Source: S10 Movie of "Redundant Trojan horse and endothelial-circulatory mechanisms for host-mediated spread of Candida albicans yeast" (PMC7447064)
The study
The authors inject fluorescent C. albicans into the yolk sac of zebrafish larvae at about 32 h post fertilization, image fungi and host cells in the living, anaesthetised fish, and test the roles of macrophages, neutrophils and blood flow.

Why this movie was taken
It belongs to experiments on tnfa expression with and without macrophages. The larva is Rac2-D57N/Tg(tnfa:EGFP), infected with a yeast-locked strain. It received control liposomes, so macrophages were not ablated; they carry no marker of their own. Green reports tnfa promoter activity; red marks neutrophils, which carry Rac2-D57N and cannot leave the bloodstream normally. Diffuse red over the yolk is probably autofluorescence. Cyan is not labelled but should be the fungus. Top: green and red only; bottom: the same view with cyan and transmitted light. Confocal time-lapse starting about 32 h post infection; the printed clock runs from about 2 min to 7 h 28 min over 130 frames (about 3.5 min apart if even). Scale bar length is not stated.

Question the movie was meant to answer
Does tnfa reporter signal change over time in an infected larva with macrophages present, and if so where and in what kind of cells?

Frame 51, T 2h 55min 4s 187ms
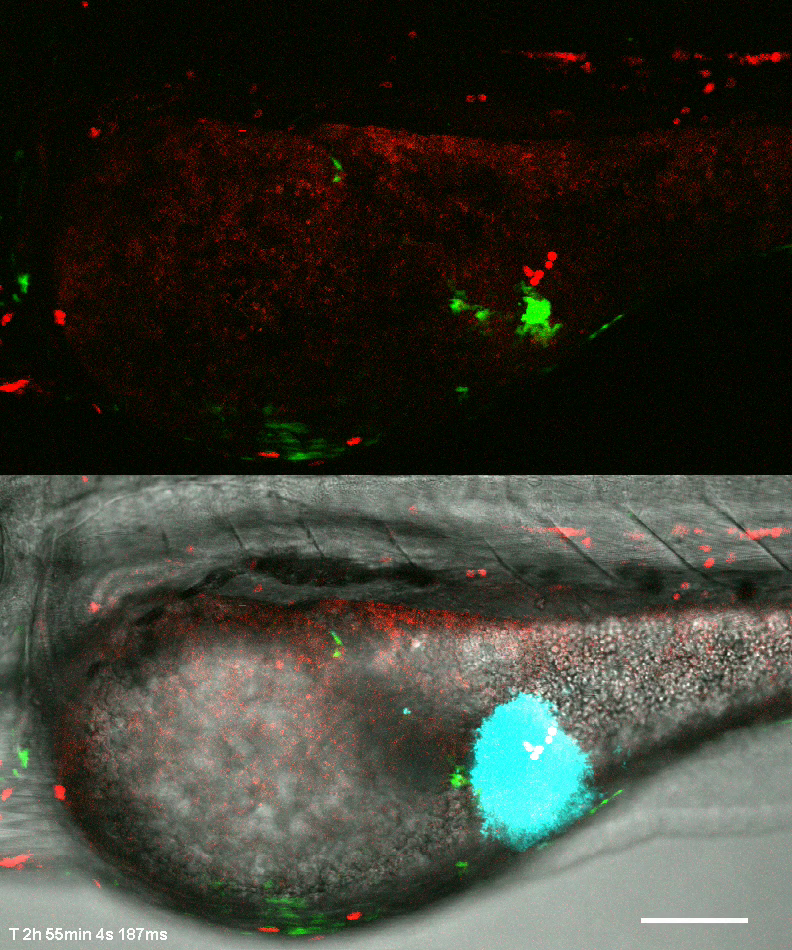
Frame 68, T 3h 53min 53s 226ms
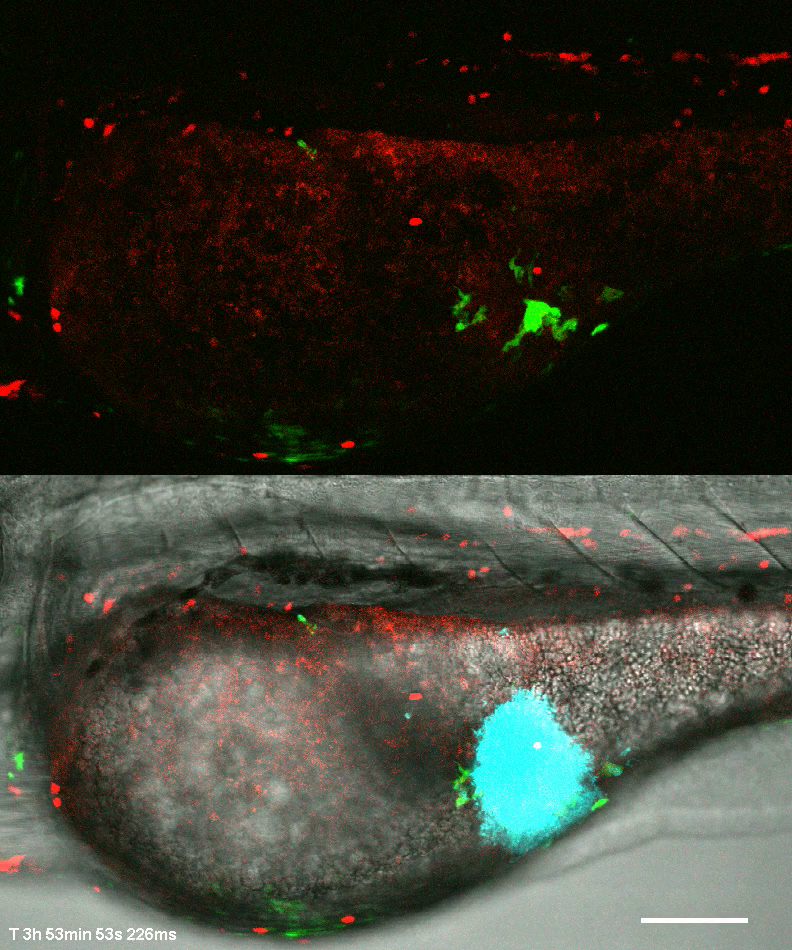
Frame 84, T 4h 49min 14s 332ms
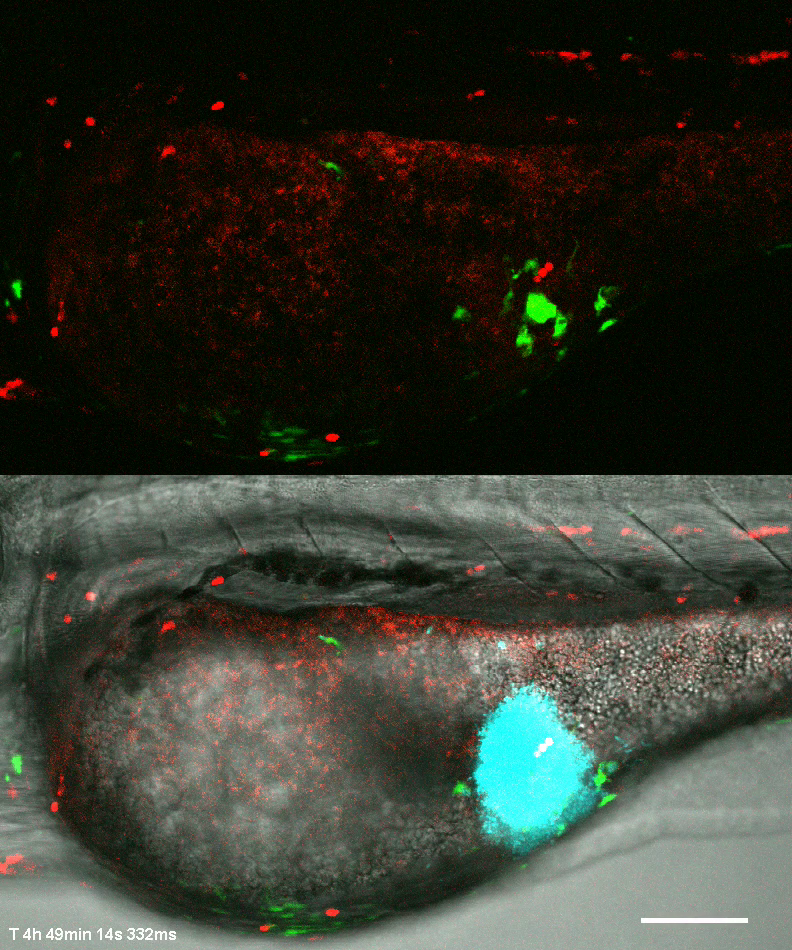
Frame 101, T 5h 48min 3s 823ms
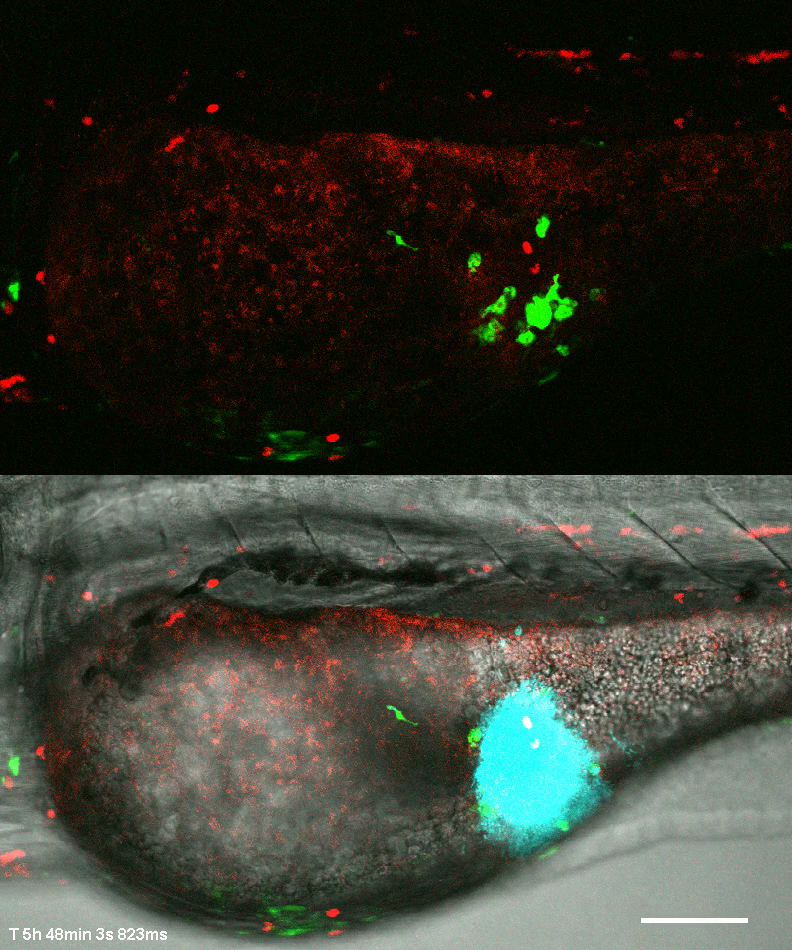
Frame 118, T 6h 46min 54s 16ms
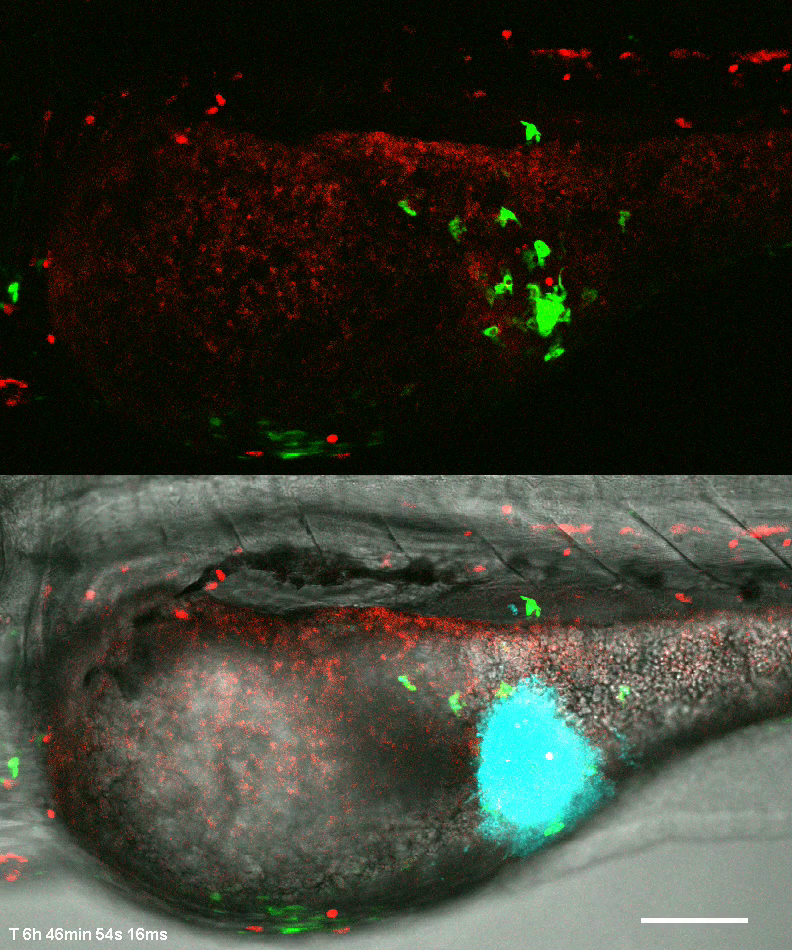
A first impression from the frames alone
Yeast specks without visible reporter leave repeatedly along one dorsal route. Seen: specks appear dorsal to the mass and near the same stretch of dorsal yolk margin in frames 37-41, 67-78, 82-107 and 115-118, sometimes two at once, with little or no tnfa reporter. Fewer are seen leaving ventrally or posteriorly. Known: yeast-locked Candida cannot crawl. Inference: a preferred exit path exists, either a vessel or a tissue plane used by tnfa-low phagocytes. Reporter-negative carriers would mean tnfa imaging misses part of the traffic that spreads yeast.

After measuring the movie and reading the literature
Yeast specks wander dorsally; one carrier glows faintly
In one fish larva, three small yeast specks moved from the top of the yeast mass toward the gut with little or no tnfa signal, but two came back, one had a faint signal of its own, and only one stayed out.

Two tests the finding needs could not be run: no movie here combines a macrophage marker with the tnfa reporter, and there is no depth information. Two that could be run went partly against it. Only 1 of 3 tracked specks leaves and stays out, and 1 of 3 is not reporter-free.

Specks do travel between the dorsal tip of the yeast mass and the dorsal yolk margin. After subtracting the still background, the sightings reduce to three hand-linked tracks. A reaches the margin and turns back, its last points faint. B crosses, returns, goes out again and returns: 347 px of path for 29 px net. C parks for over an hour, then crosses at frames 114-116 and stays. B and C could be swapped around frames 105-116, but one speck stays out either way.

Green exceeds 5 grey levels in 0 of 13 frames for A and 1 of 39 for C before contact. B exceeds 3 in 12 of 49 frames, and averaging shows a faint spot centred on it in frames 63-105, about 1.5 to 1.7 levels. This is small, about twice the offset seen for A, yet persistent. Carriers with visible reporter read 18-99. So two specks have no detected reporter and one is dim. No speck shows neutrophil-level red in 113 track frames.

Turning motion in still tissue, and a green patch around B, fit carriage by unmarked macrophages. Most loose specks in the clodronate larva S11 move more slowly, 10 of 12 below 0.65 px/min, but one reads 1.35, near B's 1.5, and this is one larva against one. The carrier is inferred, not seen, for A and C; parked C could be free yeast.

An exclusive dorsal route is not supported: detections are repeated views of few specks, and reporter-positive cells use the same strip or the anterior-dorsal yolk.

The paper shows macrophage carriage (Fig 2A), dorsal dissemination (Fig 5), and tnfa only occasionally in phagocytes with distant fungi. Figs 4, 7, S4 and S9 give total tnfa area, not carriers. Since only some zebrafish macrophages express tnfa (PMC4521581), reporter-low carriage is expected. What is left is three specks in one larva sorted by reporter. That tnfa imaging undercounts carriers is an inference.

One late event, C meeting a bright reporter cell at frames 119-130, could be recapture, transfer, contact or overlap. Transfer between phagocytes is known (PMC6746390); it is untested here.

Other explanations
1. Carriers are all dim reporter-positive, A and C below detection (about 30%, a sub-case of the best explanation). For: B. Against: A and C averages at or below zero.
2. Free yeast displaced by yolk drift, growth or tissue motion (about 12%). For: C parked f81-113; some S11 specks move. Against: ROI shifts of 1 px or less and B's reversals.
3. Free yeast carried by flow (about 5%). Against: reversals, long pauses, slow speed.
4. Rac2-D57N neutrophil carriers (about 3%). Against: no strong red in 113 of 113 track frames.
5. Mis-linking of separate specks, so that returns are different specks (about 5% for the broad picture, higher for B against C at f105-116). For: 3.5 min gaps, B missing at f113. Against: most steps are short and A is the only speck seen on its route at the time.
6. One-way preferred dorsal exit, used by tnfa-low cells: not supported as exclusive. 3 of 3 tracks share x about 490-570, but 2 of 3 return, and 1 reporter-positive track (47) uses the same strip while 4 (18, 27, 33, 42) use the anterior-dorsal yolk.

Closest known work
Nearest: PMC7447064 (source, opened): macrophage carriage of yeast and dorsal dissemination; it does not sort carriers by tnfa. PMC4521581 (opened, abstract and introduction): only some recruited zebrafish macrophages start tnfa; wound and E. coli. PMC6746390 (opened, passages): neutrophil-to-macrophage transfer of conidia in zebrafish, citing macrophage-to-macrophage transfer. PMC6520444: search abstract only. Left as new: 3 tracked specks in 1 larva, 2 with no detected and 1 with faint reporter, 2 of 3 returning.

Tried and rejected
Cyan colour threshold alone detected static yolk granules. The automatic linker merged and split specks, so tracks were assembled by hand. Registration to frame 1 misled; local registration was used. My first reading, that all three specks are at background green, was rejected for B after the frame-by-frame and averaged tests.

